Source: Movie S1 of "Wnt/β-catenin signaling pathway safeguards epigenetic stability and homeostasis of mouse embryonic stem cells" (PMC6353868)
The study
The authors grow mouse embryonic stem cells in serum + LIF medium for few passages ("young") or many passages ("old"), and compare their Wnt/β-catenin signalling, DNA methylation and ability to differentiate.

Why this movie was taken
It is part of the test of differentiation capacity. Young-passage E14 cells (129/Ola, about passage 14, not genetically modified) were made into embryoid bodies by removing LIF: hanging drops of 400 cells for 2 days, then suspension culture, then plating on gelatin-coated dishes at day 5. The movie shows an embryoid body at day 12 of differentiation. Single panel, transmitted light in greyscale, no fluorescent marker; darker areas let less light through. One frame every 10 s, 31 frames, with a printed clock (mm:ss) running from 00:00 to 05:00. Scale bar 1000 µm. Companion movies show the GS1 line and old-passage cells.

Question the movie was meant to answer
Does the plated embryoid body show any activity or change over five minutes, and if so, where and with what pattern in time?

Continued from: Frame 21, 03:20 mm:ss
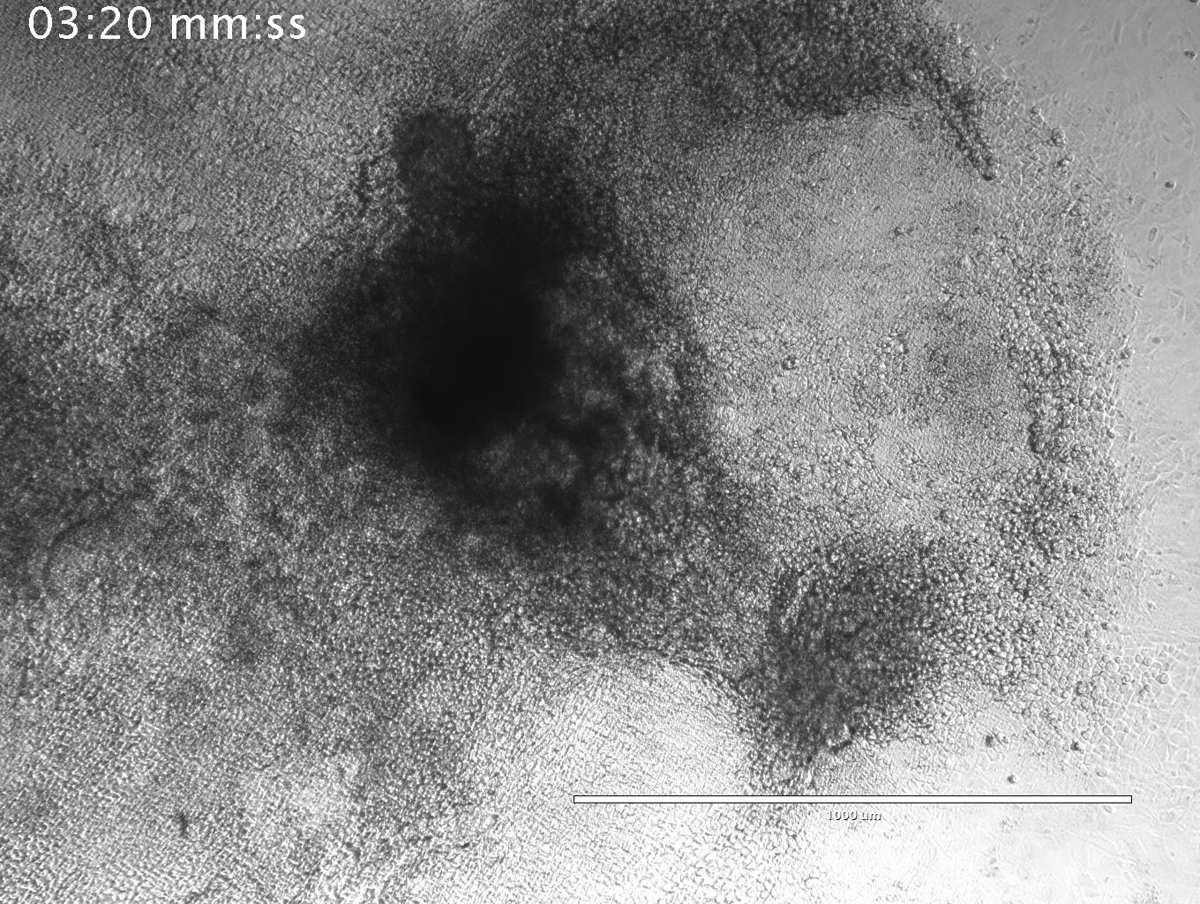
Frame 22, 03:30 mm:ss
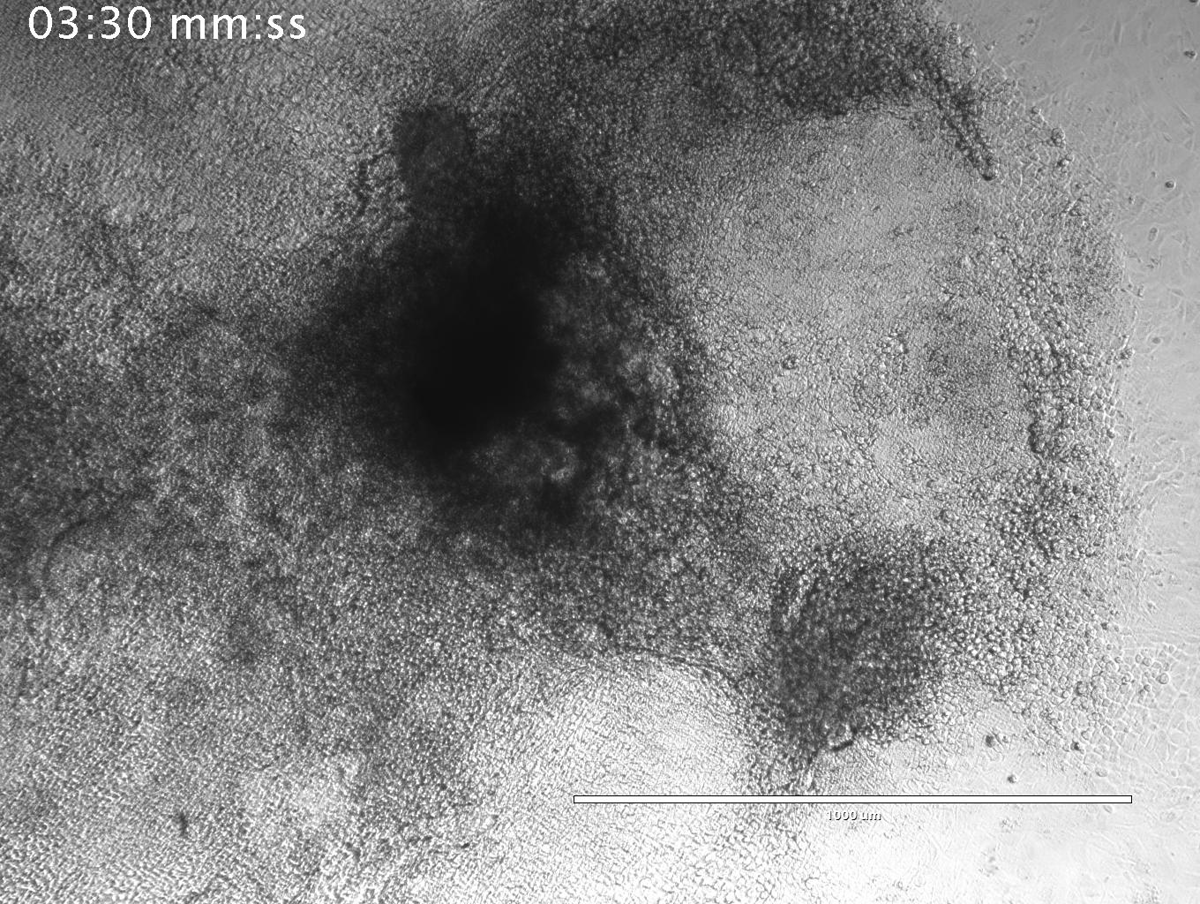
The embryoid body's contractile cells have relaxed, letting stretched tissue and matrix recoil from the deformed shape of 03:20. The band moves about 13 µm away from the mound and the flank's dense clump about 12 µm with it, while the mound moves about 5 µm the opposite way and its lower tip slips back outward. The upper lobe moves about 5 µm away from the core. The flank's thinner patch regains its bright, curved edge, and the outer rim and flat cells beyond it hold still.

Opposite sides moving apart together fits the release of a shared inward pull from the tissue between them, most likely from coupled cardiomyocytes. The body returns to the shape it had at 02:50 and 03:00 to within about 1 µm over most of the tissue, so relaxation again restores a fixed resting state. This pair shows reversible contraction clearly but still gives no beat rate.

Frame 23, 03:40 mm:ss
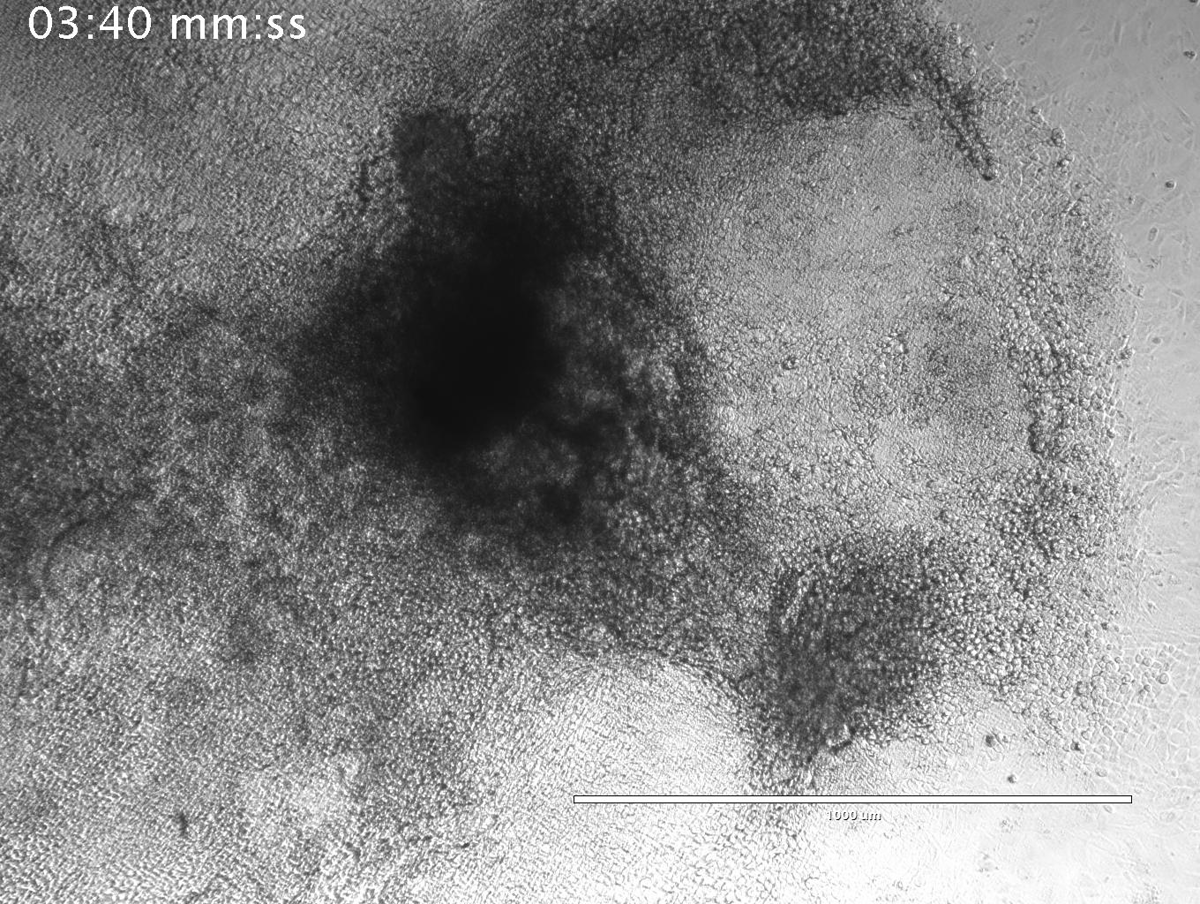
The embryoid body's contractile cells have shortened again, undoing within 10 s the recoil seen at 03:30. The band moves about 13 µm toward the mound, the flank's dense clump about 11 to 12 µm with it, and the mound with its lower tip about 5 µm toward the band. The upper lobe moves back toward the core by about 5 µm. The flank's thinner patch loses its bright, curved edge, and the outer rim stays anchored.

The body reaches almost exactly the shape of 02:40 and 03:20, with the same peak displacement. That supports one coupled contractile group, most likely cardiomyocytes in the bridge between core and mound, pulling repeatedly to a fixed shortening through the same attachments. The apparent 20 s cycle is not a beat period: further beats could fall between samples, and single ventricular-like cardiomyocytes from mouse embryonic stem cells beat at about 1.3 to 1.7 per second in other work (PMC6042741).

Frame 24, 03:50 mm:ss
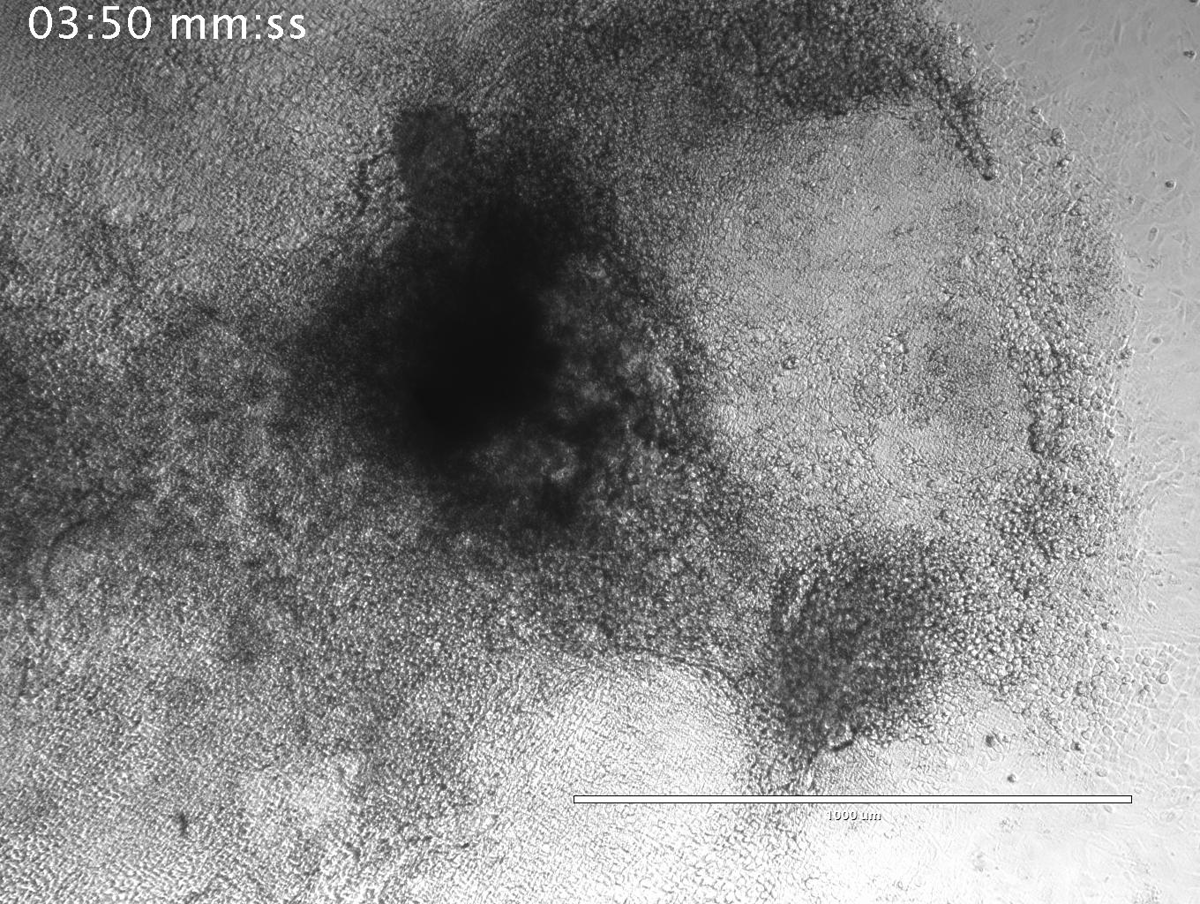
The embryoid body's contractile cells have relaxed again, and the tissue has recoiled to nearly the shape it had at 03:30. The band and the flank's dense clump move about 13 and 11 µm away from the mound, the mound about 5 µm back out, and the upper lobe about 5 µm away from the core. The thinner patch in the flank recovers its bright, curved edge, while the outer rim stays put.

Deformed, recoiled, deformed and recoiled states in four successive samples, with net displacement under about 1 µm over most of the tissue, suggest an elastic tissue loaded repeatedly through lasting attachments, most likely by coupled cardiomyocytes. Irreversible slippage is now a poor explanation. The alternation could reflect a 20 s cycle, but a steady faster rhythm could look the same if each 10 s sample fell about half a cycle out of step with the last, and irregular beats could match by chance.

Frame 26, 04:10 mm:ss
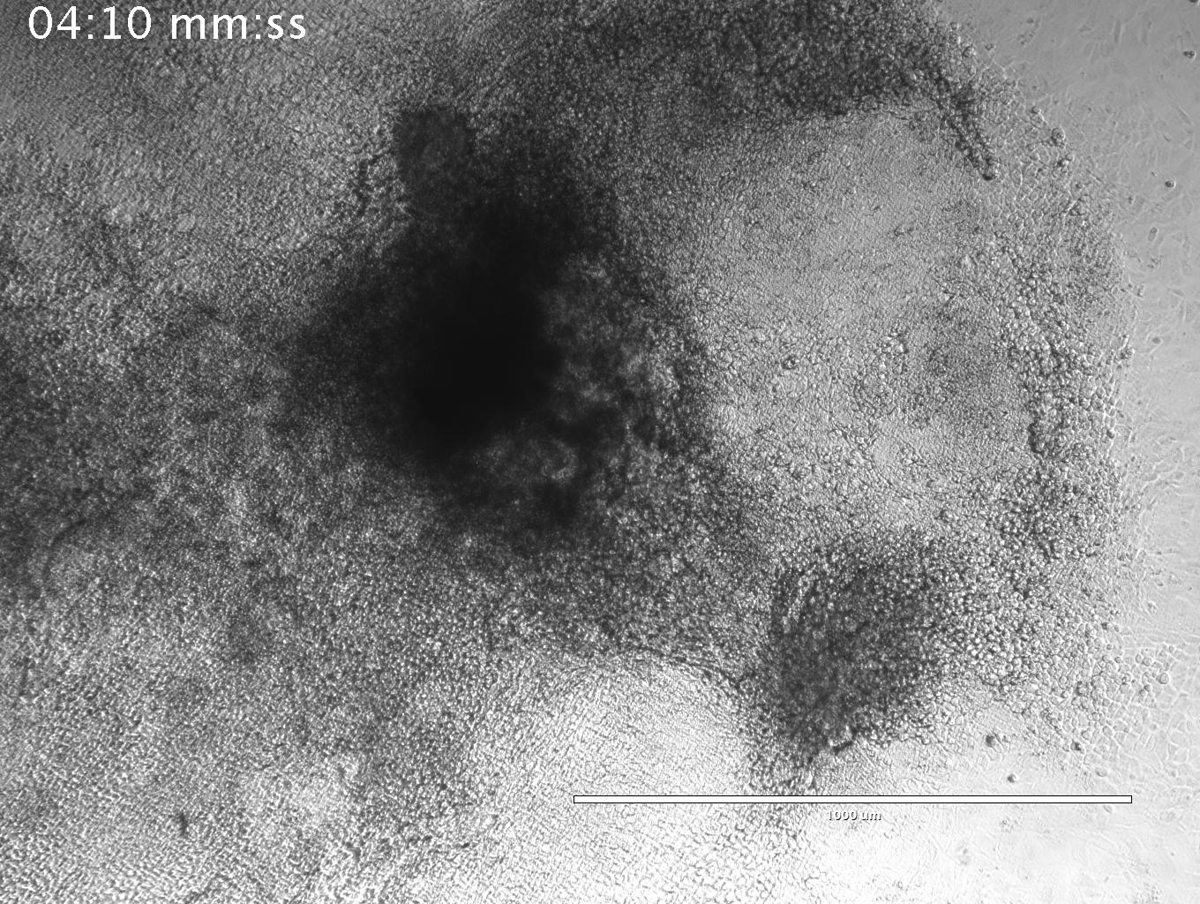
The secondary mound has probably contracted, or was caught at an early or late moment of a larger beat, while the core stays nearly relaxed. The tissue looks the same at 03:50 and 04:00. By 04:10 the mound's core-facing side has drawn in by about 3 µm, up to about 4 to 5 µm at its most mobile part, and its lower tip has been pulled up to meet it. The band moves only about 2 µm toward the mound, the flank's dense clump about 2 to 3 µm, and the upper lobe about 1 µm. The outer rim stays anchored.

The mound looked like this at 00:50 and 01:30, again with the band almost at rest, so mound and bridge do not reach their peaks together. That could be conduction delay across the bridge, slower relaxation in the mound, or a separate group of cardiomyocytes within it. Two matching samples at 03:50 and 04:00 also break the alternation of the previous frames, which argues against a fixed 20 s cycle and fits faster or irregular beating sampled at varying phases.

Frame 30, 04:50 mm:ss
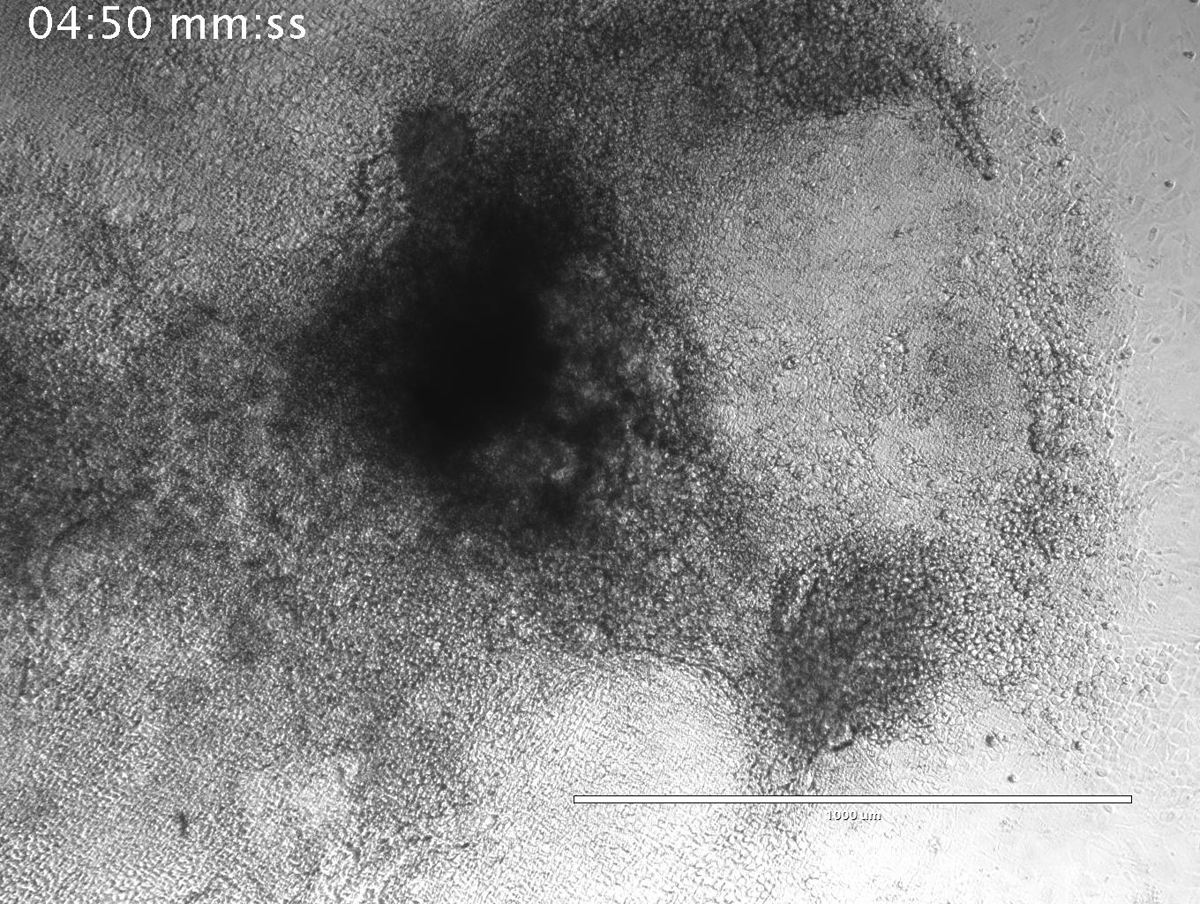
The core and the bridge to the mound stay relaxed at every sample, but smaller contractile sites elsewhere do not. At 04:20 the mound has recovered, while tissue beside the core's upper end, on the side away from the lobe, draws toward its own centre by about 4 to 5 µm, as it did at 01:50; it has relaxed by 04:30 and moves again by about 2 µm at 04:40. The patch of thin outgrowth that twitched at 00:10 and 02:10 is drawn in by about 4 µm at both 04:20 and 04:30. By 04:50 everything is at rest. The band and dense clump move no more than about 1 µm throughout.

Sites that shorten while the core is still, and at times of their own, are probably separate groups of cardiomyocytes with their own pacemaking or only weak coupling to the main group. The main group may have paused. However, it was relaxed in most samples anyway, so a quiet run of this length could arise by chance from continuing beats that fell between frames.

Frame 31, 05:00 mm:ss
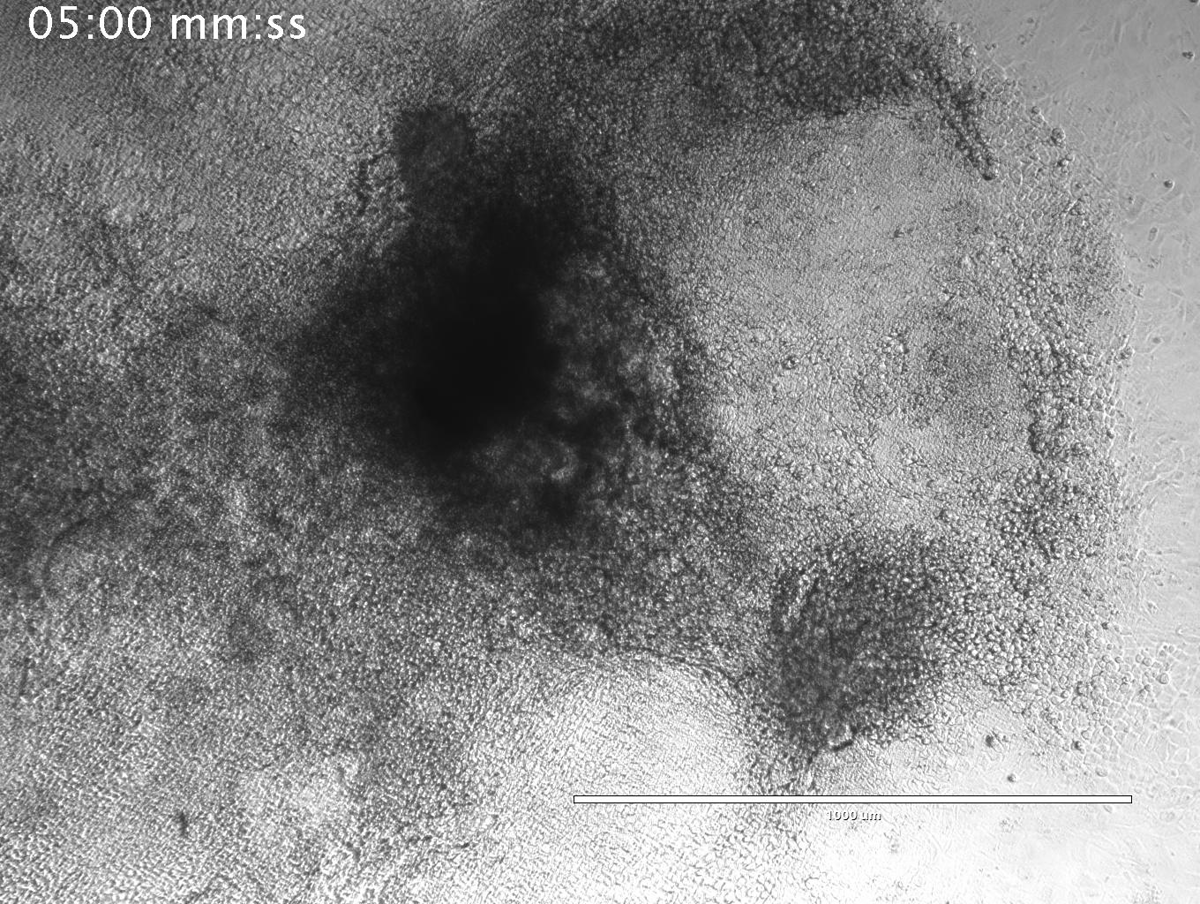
The embryoid body is at rest again at 05:00: core flank, dense clump, band, upper lobe and secondary mound all match 04:50 to within about 1 µm, and the smaller sites are almost still. The final shape is also close to the resting shape first seen at 00:30, so five minutes of repeated pulling left little lasting deformation.

Over the movie, the band and flank stood strongly displaced in 9 of 31 samples, and the mound was drawn in with little band movement in another 6. Catching a contraction that lasts about a second or less in roughly a third of randomly timed samples would require beats every few seconds or faster, so most beats probably fell between frames; slow, sustained contractions are the less likely alternative. The pattern suggests that this young-passage body formed working contractile tissue, most likely a main group of coupled cardiomyocytes between core and mound, with several smaller foci. Beat rate, true pauses and cardiac identity remain open; faster imaging, calcium recording and staining for cardiac troponin T would address them.

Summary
Embryonic stem cells that lose LIF and aggregate normally leave pluripotency and form mixed tissues. By day 12 this embryoid body had a thick core, a secondary mound and an outgrowth anchored to the gelatin. Its tissue switched between one resting shape and one shortened shape within 10 s, too fast and too reversible for crawling, growth or slippage. The likeliest motor is a group of coupled cardiomyocytes in the band between core and mound, whose calcium-triggered shortening draws both sides together, with elastic recoil restoring them.

The movie opens with the body shortened (00:00 to 00:20) and relaxed at 00:30. The band and flank were strongly displaced again at 01:20, 02:00, 02:30, 02:40, 03:20 and 03:40, and recovered each time. At its peak the band moved about 13 µm toward the mound, the mound about 5 µm toward the band and the upper lobe about 5 µm toward the core. In six other samples the mound was drawn in with the band almost at rest (00:50, 01:30, 01:50, 02:20, 03:10, 04:10). Smaller sites contracted at other times: beside the core's upper end (01:50, 04:20), at the margin below the lobe (02:20, 03:10), and in the thin outgrowth (00:10, 02:10, 04:20 to 04:30). The outer rim stayed anchored throughout.

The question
Yes, the embryoid body is active. Movement is strongest in the band and flank, spreads to lobe and mound, and also arises in separate small foci; the rim does not move. The same measurement finds rapid local movements in the young-passage GS1 body but essentially none in the companion movies of old-passage E14 and GS1 bodies, which supports contraction rather than an imaging effect; these are single movies of each kind.

The pattern in time is repeated contraction and relaxation without a readable rhythm. The band was strongly displaced in 9 of 31 samples. If each contraction lasts about a second or less and sampling is effectively random, beats must come every few seconds or faster, and most fell between frames. Quiet runs such as 04:20 to 05:00 at the core are no longer than chance would give, so pauses are not shown. Mouse stem-cell ventricular-like cardiomyocytes beat at about 1.3 to 1.7 per second in other work (PMC6042741). Cardiac identity is inferred from movement, timing and culture age.

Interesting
The body appears to contain several contractile foci that do not all fire together. The focus beside the core's upper end and the one in the thin outgrowth each converge on their own centre while the band is relaxed, so they are not simply pulled by it. Separate pacemakers are the likeliest reason. Confidence is moderate. Calcium imaging at 50 or more frames per second would map the foci, and a gap-junction blocker would test what couples them.

Band and mound do not reach their peaks together: the mound is drawn in when the band is almost at rest. Conduction delay across the band, slower relaxation, or a separate mound group could explain this. Confidence is moderate that they are out of step and low on the cause. Fast video would give the order within a single beat.

The tissue returned to nearly the same shape after every pull: the flank at 05:00 differs from 00:00 mainly because the first frame was contracted, and it closely resembles the resting shape of 00:30. Neighbouring tissue thus acts as an elastic load with lasting attachments. Confidence is high for recoil. Relaxing the tissue with blebbistatin would show how much resting tension remains, with care because it also inhibits non-muscle myosin.

